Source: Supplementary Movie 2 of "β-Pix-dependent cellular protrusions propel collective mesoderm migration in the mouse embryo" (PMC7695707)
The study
The authors image living mouse embryos around gastrulation, track single cells and reconstruct them in 3D, to test what β-Pix (Arhgef7), an activator of the small GTPases Rac1 and Cdc42, does in migrating mesoderm.

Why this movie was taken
It is the mutant counterpart of a wild-type tracking movie. It shows a mesodermal wing of a live, cultured E7.5 embryo in which β-Pix is deleted in the epiblast and its derivatives (Sox2-Cre), seen from the lateral side (sagittal optical sections). Green is membrane-GFP, outlining epiblast-derived cells including nascent mesoderm; Hex-GFP, also green, is expressed in anterior visceral endoderm cells. Coloured lines are cell trajectories, colour-coded in time; the white dots appear to mark the current positions of tracked cells. Single panel, confocal projection 6 µm thick, one image every 6 min for 1 h 12 min. No clock, scale bar or axis labels are visible in the frames supplied, so the embryo's orientation is not certain.

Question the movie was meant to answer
Without β-Pix, in which directions do individual mesodermal wing cells move, how steadily, and how do the paths of neighbouring cells compare?

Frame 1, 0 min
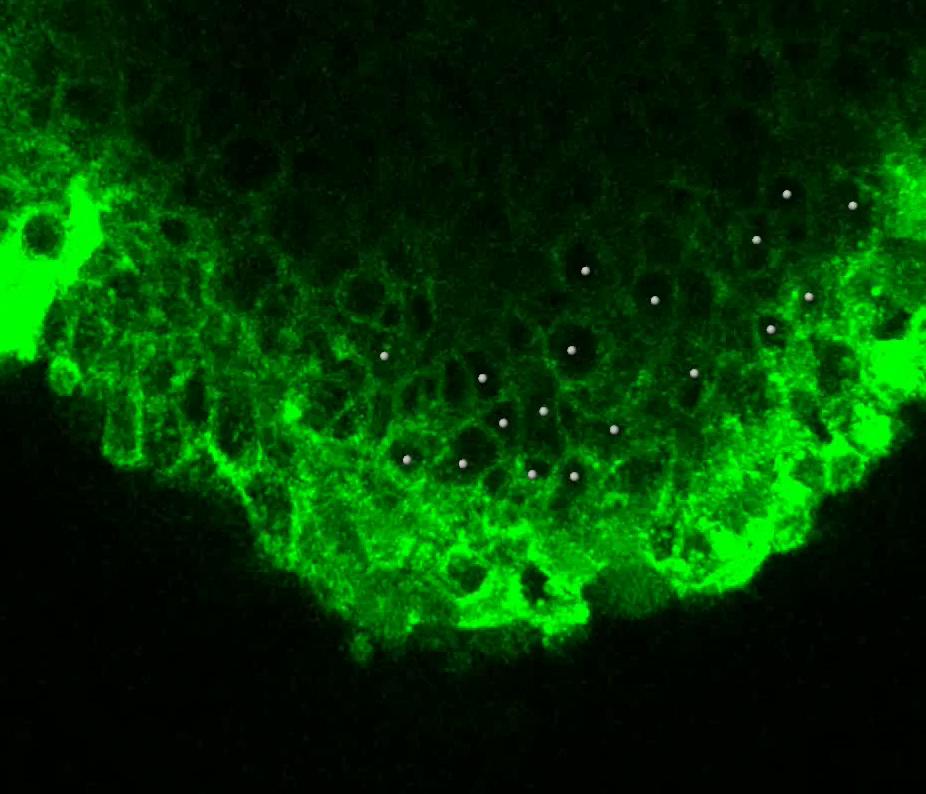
This is one of the mesodermal wings of a living E7.5 mouse embryo, the layer of cells that leaves the posterior primitive streak and spreads anteriorly between the epiblast and the visceral endoderm. In wild-type embryos, wing cells migrate as individuals rather than as a sheet [PMC3704669], yet neighbours touch through protrusions and take meandering but directional paths that need Rac1 [PMC6450669]. β-Pix activates Rac1 and Cdc42, which drive actin protrusions in many migrating cells, and it is also recruited to focal adhesions. Here the epiblast and its descendants, mesoderm included, lack it, so the movie tests whether these cells can still move, hold a heading and match their neighbours.

At this starting point, membrane-GFP outlines closely packed, rounded to polygonal cells with GFP-poor interiors, so the mutant tissue contains a populated cell layer. Eighteen cells are marked, most within these interiors, and no paths have accumulated yet. Both near neighbours and more distant cells are marked, so their headings can be compared. The much brighter cells along the outer margin may be Hex-GFP-expressing visceral endoderm or epiblast-derived definitive endoderm joining the outer layer, which begins around this age [PMC6450669]; brightness alone cannot separate them. No cell shows a clear leading edge, though fine protrusions could be lost in this dense membrane signal. Polarity and direction therefore remain open, as does which side is anterior.

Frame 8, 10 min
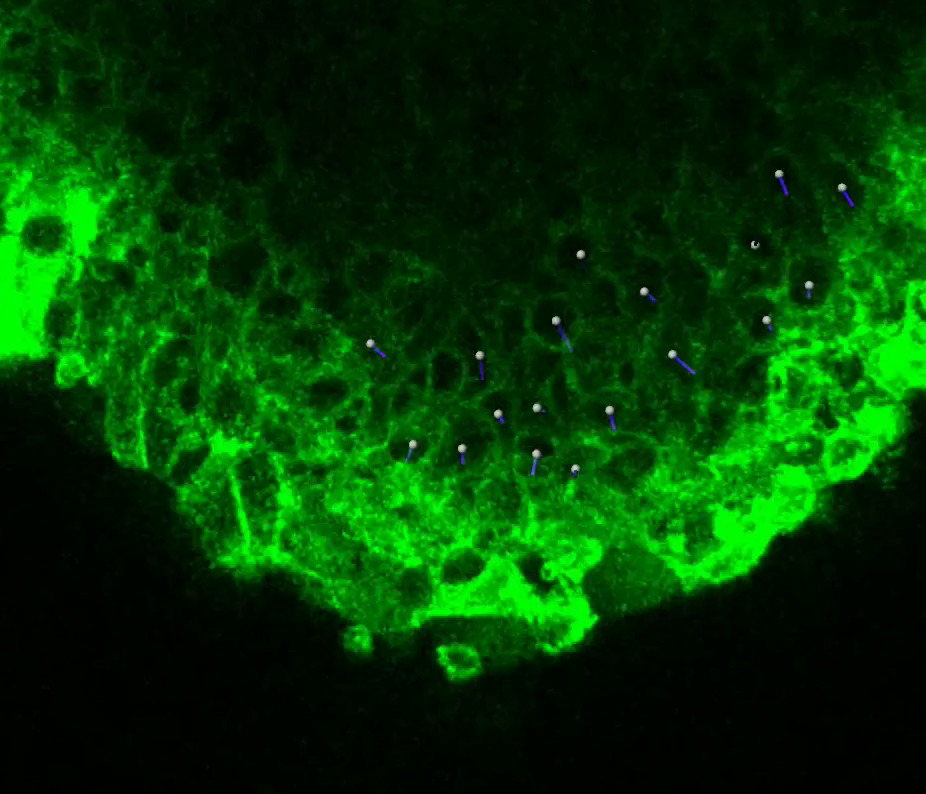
The mutant mesodermal cells still change position, so losing β-Pix has not simply frozen them. Their tracks reflect just one imaging step. Nearly all of the 18 tracked cells shift away from the outer embryo margin, several with a sideways component. The typical step is about a third of a cell diameter and the longest about two thirds, while others barely move. One cell in the upper group hardly shifts or goes slightly the opposite way, and close neighbours near the margin differ more than twofold in displacement.

The shared heading does not yet show coordinated migration. Untracked cells and cavities of the distal margin shift the same way by about three quarters of the typical tracked step, while a large bright cell at the opposite edge nearly stays put, so much of this first move may be the tissue deforming or tilting. Elongated outer cells also come into clearer outline and a rounded cell appears beyond the margin, as if the optical plane had changed. The unequal steps are harder to explain by uniform drift and probably include active movement or jostling by neighbours. Steadiness cannot be judged from one step.

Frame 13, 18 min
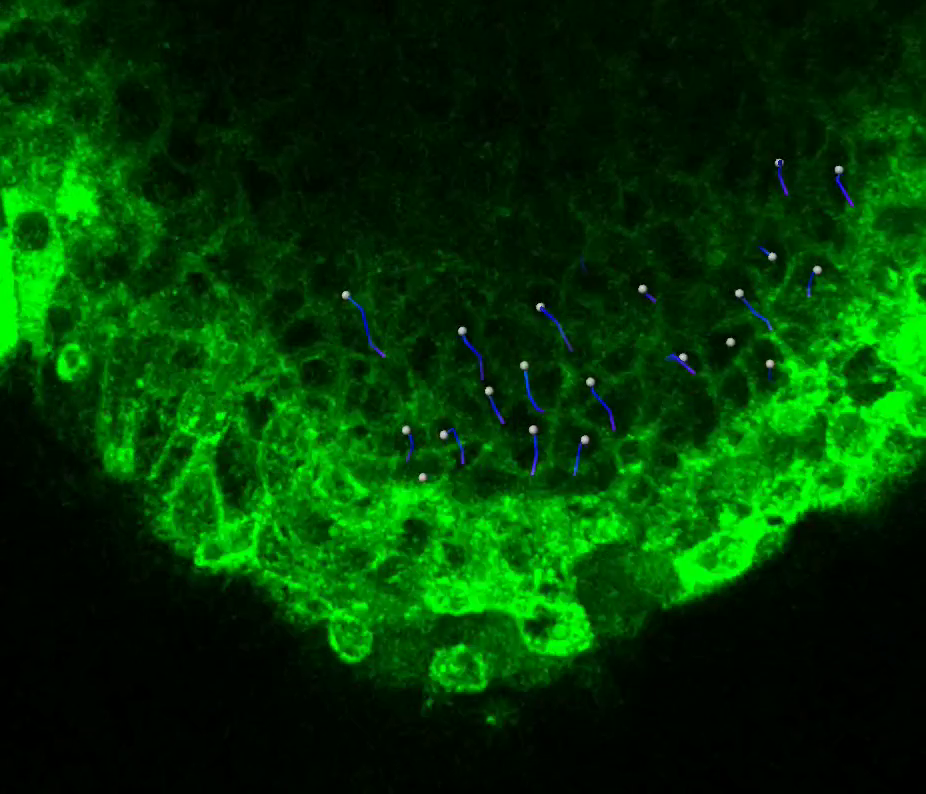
The mutant cells are still motile, but they now hold their headings unequally. Most continue away from the distal margin, and the front-runner has covered nearly one and a half cell diameters along a gently bent path. Others falter: one cell in the middle of the marked group doubles back over part of its path, one near the margin turns sideways, and a third pauses. In the upper group, one cell moves toward the margin while close neighbours move away, one by about two thirds of a cell diameter.

The margin and its attached rounded cells barely follow the inward movement, and the large bright cell at the opposite edge slips slightly outward. This weakens whole-embryo drift as the explanation, although changing cell outlines suggest that the optical plane is shifting through curved tissue. β-Pix loss probably leaves enough Rac1/Cdc42 activity, or other activators, for movement; whether it causes the reversals needs the wild-type comparison. One track has ended and three have begun, so the sampled cells are no longer identical.

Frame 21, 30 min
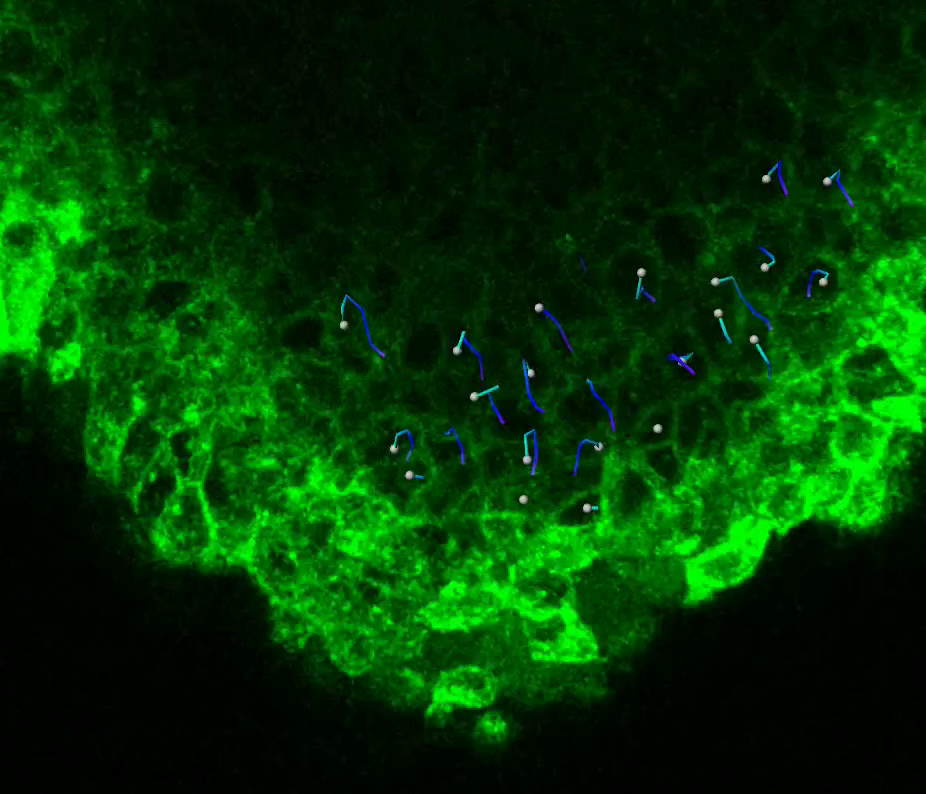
The mutant wing cells have largely lost the heading they shared earlier, yet they keep moving. Several that had been advancing away from the distal margin now turn back, bending their paths into hooks. One cell near the margin retraces about two thirds of its advance, and the early front-runner falls back by more than half a cell diameter. Others veer sideways or stall. In the upper group, two adjacent cells still move inward by similar amounts, so some neighbours agree, while several cells around them turn toward the margin or sideways.

The distal margin and its attached cells also shift outward, by about a fifth of a cell diameter, which is as far as the typical tracked cell falls back. Tissue movement or a changing optical plane therefore probably accounts for much of the shared reversal. It cannot explain the longest retreats or the inward-moving cells. Beneath this, the cells may be failing to keep Rac1/Cdc42-driven protrusions on one side or to stabilise new adhesions, but neither is resolved here. Two more tracks have ended and three new ones have begun, so the sample has changed again.

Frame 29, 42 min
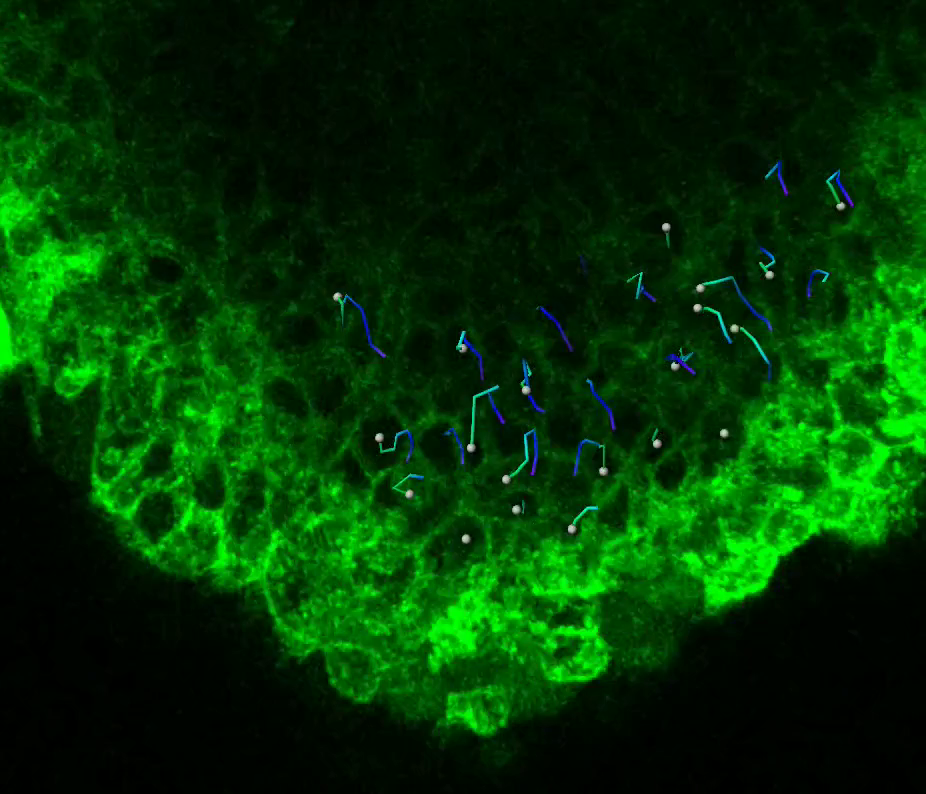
The mutant wing cells keep moving but drift further apart in heading. In the first half of this interval one mid-group cell travels most of a cell diameter toward the margin while its neighbours shift little. The early front-runner instead regains its ground away from the margin, so its reversal was not final. The margin and its attached cells slide outward throughout, by about a fifth of a cell diameter per imaging step, so smaller marginward shifts may be passive. The mid-group run is several times larger, and the front-runner moves against the slide, so both are better evidence of movement within the wing.

Local agreement persists: three adjacent upper cells, including the earlier pair, still move inward together, slowing later. Another tangles around its starting point. Mutant cells can therefore probably still polarise, but often fail to maintain one direction or pass it to neighbours; shared contacts or local tissue flow could explain the trio. Four tracks ended and three began, perhaps as cells left the thin optical section, so persistence is incompletely sampled.

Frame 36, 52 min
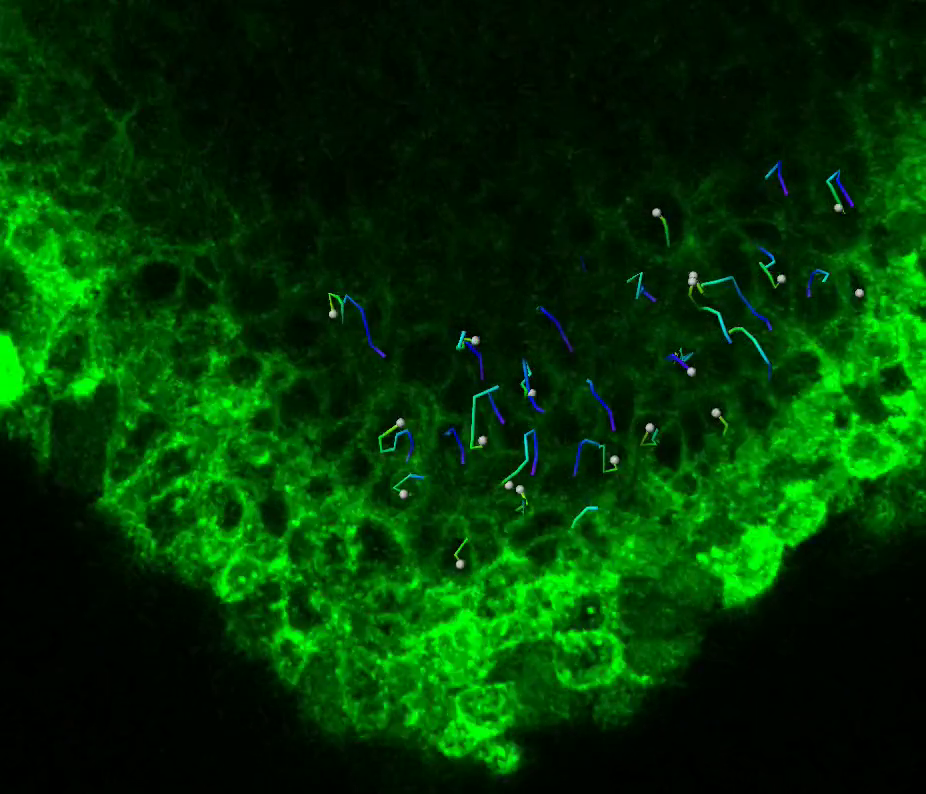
The mutant wing cells remain motile but turn repeatedly, with steps about three quarters as long as at the start, so movement yields little net advance for most. The early front-runner turns back toward the margin a second time, by nearly half a cell diameter. The mid-group cell that had run marginward now moves sideways, then slightly inward. Others make small back-and-forth steps, and the tangled cell stays near its start.

Several central cells swing inward late in the interval while a near-margin cell continues outward by roughly half a cell diameter. A rounded cell attached to the distal margin slips slightly outward, so uniform drift cannot explain this, though changing outlines at the margin still suggest tissue deformation or a shifting optical plane.

Two of the inward-moving upper trio persist and converge until their markers almost overlap, probably at different depths; the third is no longer tracked. The leading one is now nearly two cell diameters from its start, the largest net advance of any tracked cell. These mutant cells can therefore hold a heading locally. Weakly stabilised protrusions or adhesions could explain the frequent turning elsewhere, but neither is resolved.

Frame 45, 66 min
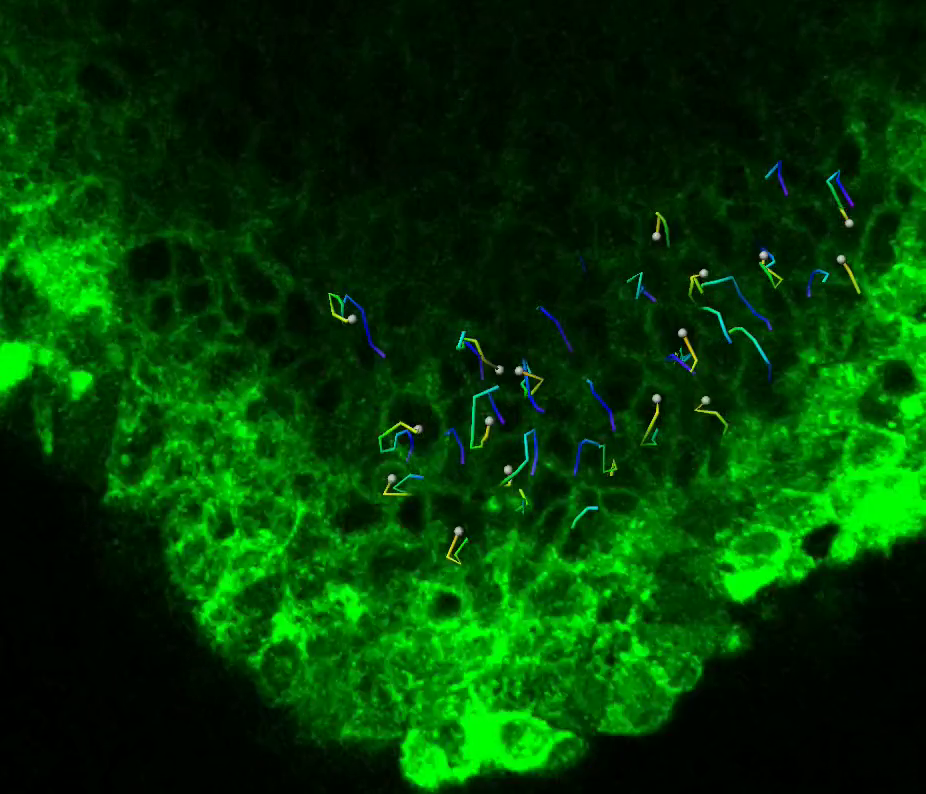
The mutant wing cells turn again, and many recover an inward heading, so they can still repolarise after stalling. At first, several step sideways in opposite directions. Then most in the middle and near-margin groups move inward, including the tangled cell, which finally leaves its start by almost a cell diameter. Its earlier confinement was therefore a pause rather than an inability to migrate.

This agreement is incomplete. Two upper cells move marginward while others nearby go inward, and two mid-group neighbours approach from different directions until roughly half a cell diameter apart. During the inward step, cells at the distal tip of the margin also slide inward by a comparable amount, while those along the sides do not, so part of the shared step may be local tissue deformation. The tangled cell's step is several times larger than that slide. Newly visible bright cells now extend the outline at the tip, so the optical plane is probably changing too.

Remaining Rac1/Cdc42 activity probably supports these bouts, with β-Pix loss perhaps making leading-edge protrusions harder to sustain; neither is resolved. Three tracks have ended, including one of the converging upper pair, so that pair's contact cannot be followed.

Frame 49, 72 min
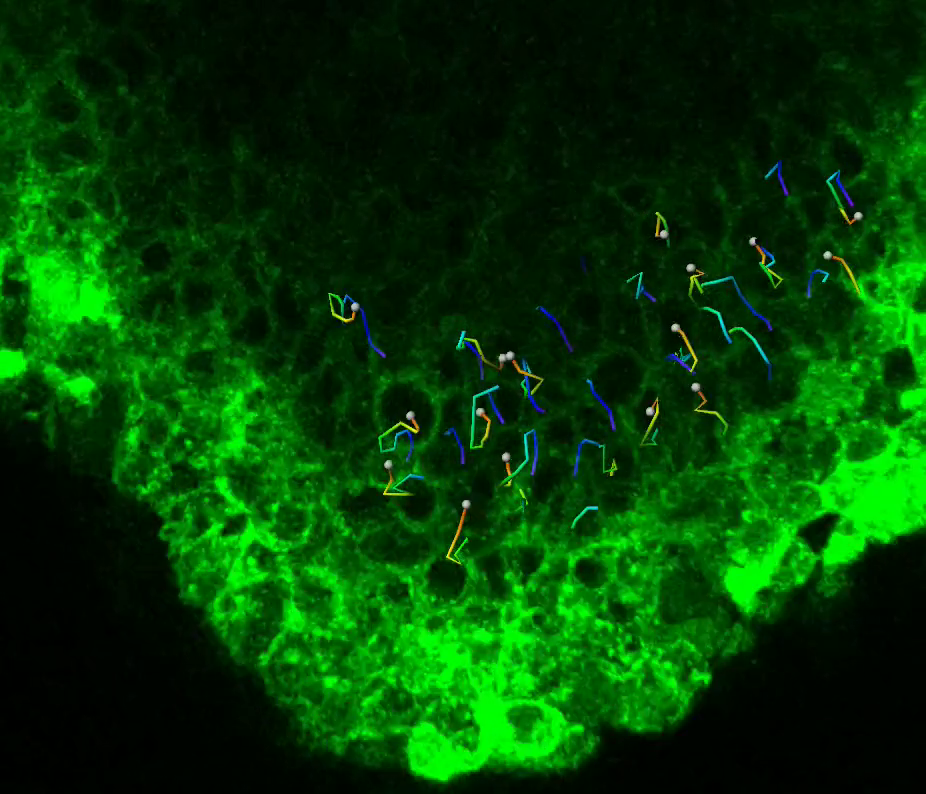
The mutant wing cells mostly keep their recovered inward heading for this last imaging step, but part of that agreement is probably passive. The same 16 cells remain tracked, and many shift inward by about a quarter of a cell diameter. The distal margin and its attached cells again slide inward, by more than half as much, but their sideways shift is opposite to that of most tracked cells, so the two layers do not move as one rigid block.

Some differences remain. One mid-group cell reverses toward the margin while its neighbour moves inward, and upper cells step sideways in opposite directions. The cell nearest the margin advances by about half a cell diameter, but a cavity beside it shifts similarly, suggesting local tissue flow or a changing optical plane. The two approaching mid-group neighbours nearly overlap, perhaps at different depths.

Over 72 min, these cells remain motile but repeatedly turn. The early front-runner ends only about one cell diameter from its start, while the surviving member of the upper pair ends one and a half to two diameters away, so a straighter course was possible but rare. Poorly sustained protrusions or adhesions could explain the turning.

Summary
Mesodermal wing cells spread between epiblast and visceral endoderm, in wild type as individuals whose protrusions touch neighbours and whose paths need Rac1 [PMC6450669], one of the GTPases β-Pix activates. Here mutant cells stayed motile for 72 min but rarely held a heading. Until 18 min most moved away from the distal margin, the front-runner by nearly one and a half cell diameters. By 30 min many had hooked back or veered sideways. At 42 min neighbours had diverged, although three adjacent upper cells still moved inward together. Around 52 min repeated turns left most with little advance. By 66 min many recovered an inward heading, largely kept at 72 min. The margin followed the same inward, outward, inward sequence, so tissue movement or a changing optical plane contributed to the shared steps. Residual Rac1/Cdc42 activity or other activators probably support movement, while protrusions or adhesions may be poorly sustained; neither was resolved.

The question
Without β-Pix, the tracked cells first move mostly inward, then marginward, sideways and inward again. Their net displacement is typically only about 0.3 of the path travelled, and about a third of successive steps turn by more than 90°. The early front-runner ends about one cell diameter from its start; the best-advanced, an upper cell, ends one and a half to two away. Neighbours agree only in part: most share the early heading (18 min), and the upper trio runs in parallel (42 min), but others diverge, and paths bend or tangle differently by 52 and 72 min.

In the matching wild-type movie, cells head toward the anterior and distal poles with a net-to-path ratio near 0.8, and few successive steps (7%) turn by more than 90°. The mutant paths remain less straight after each group's average motion is subtracted. This supports lost directionality, but it compares one embryo of each kind, anterior is uncertain here, and several tracks end early.

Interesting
First, many cells change heading at similar times, and the untracked margin changes with them: its shift toward or away from the distal pole closely follows that of the typical cell. Much of the shared turning is therefore probably tissue movement, with individual turns added to it. Confidence is good for the match, moderate for the cause. Tracking epiblast and visceral endoderm together in 3D, then subtracting their motion, would separate these.

Second, the upper trio keeps a common heading until about 42 min while nearby cells turn, and two continue to about 52 min, on paths about as straight as wild-type ones. Some mutant cells may still coordinate through contacts, or lie on more permissive matrix. Confidence is moderate for the parallel paths, low for the cause. Mosaic labelling, cadherin and matrix imaging, or ablating one member could test it.

Third, the embryo's outline at the distal tip extends by more than two cell diameters, but outer cells that can be followed shift outward by much less, and new outer cells keep appearing beyond them. Most of the extension is therefore probably tissue entering the optical section as the embryo tilts or sinks, with growth or sliding of the outer layer still possible. Confidence is moderate. Whole-embryo light-sheet imaging with separate layer markers would decide.

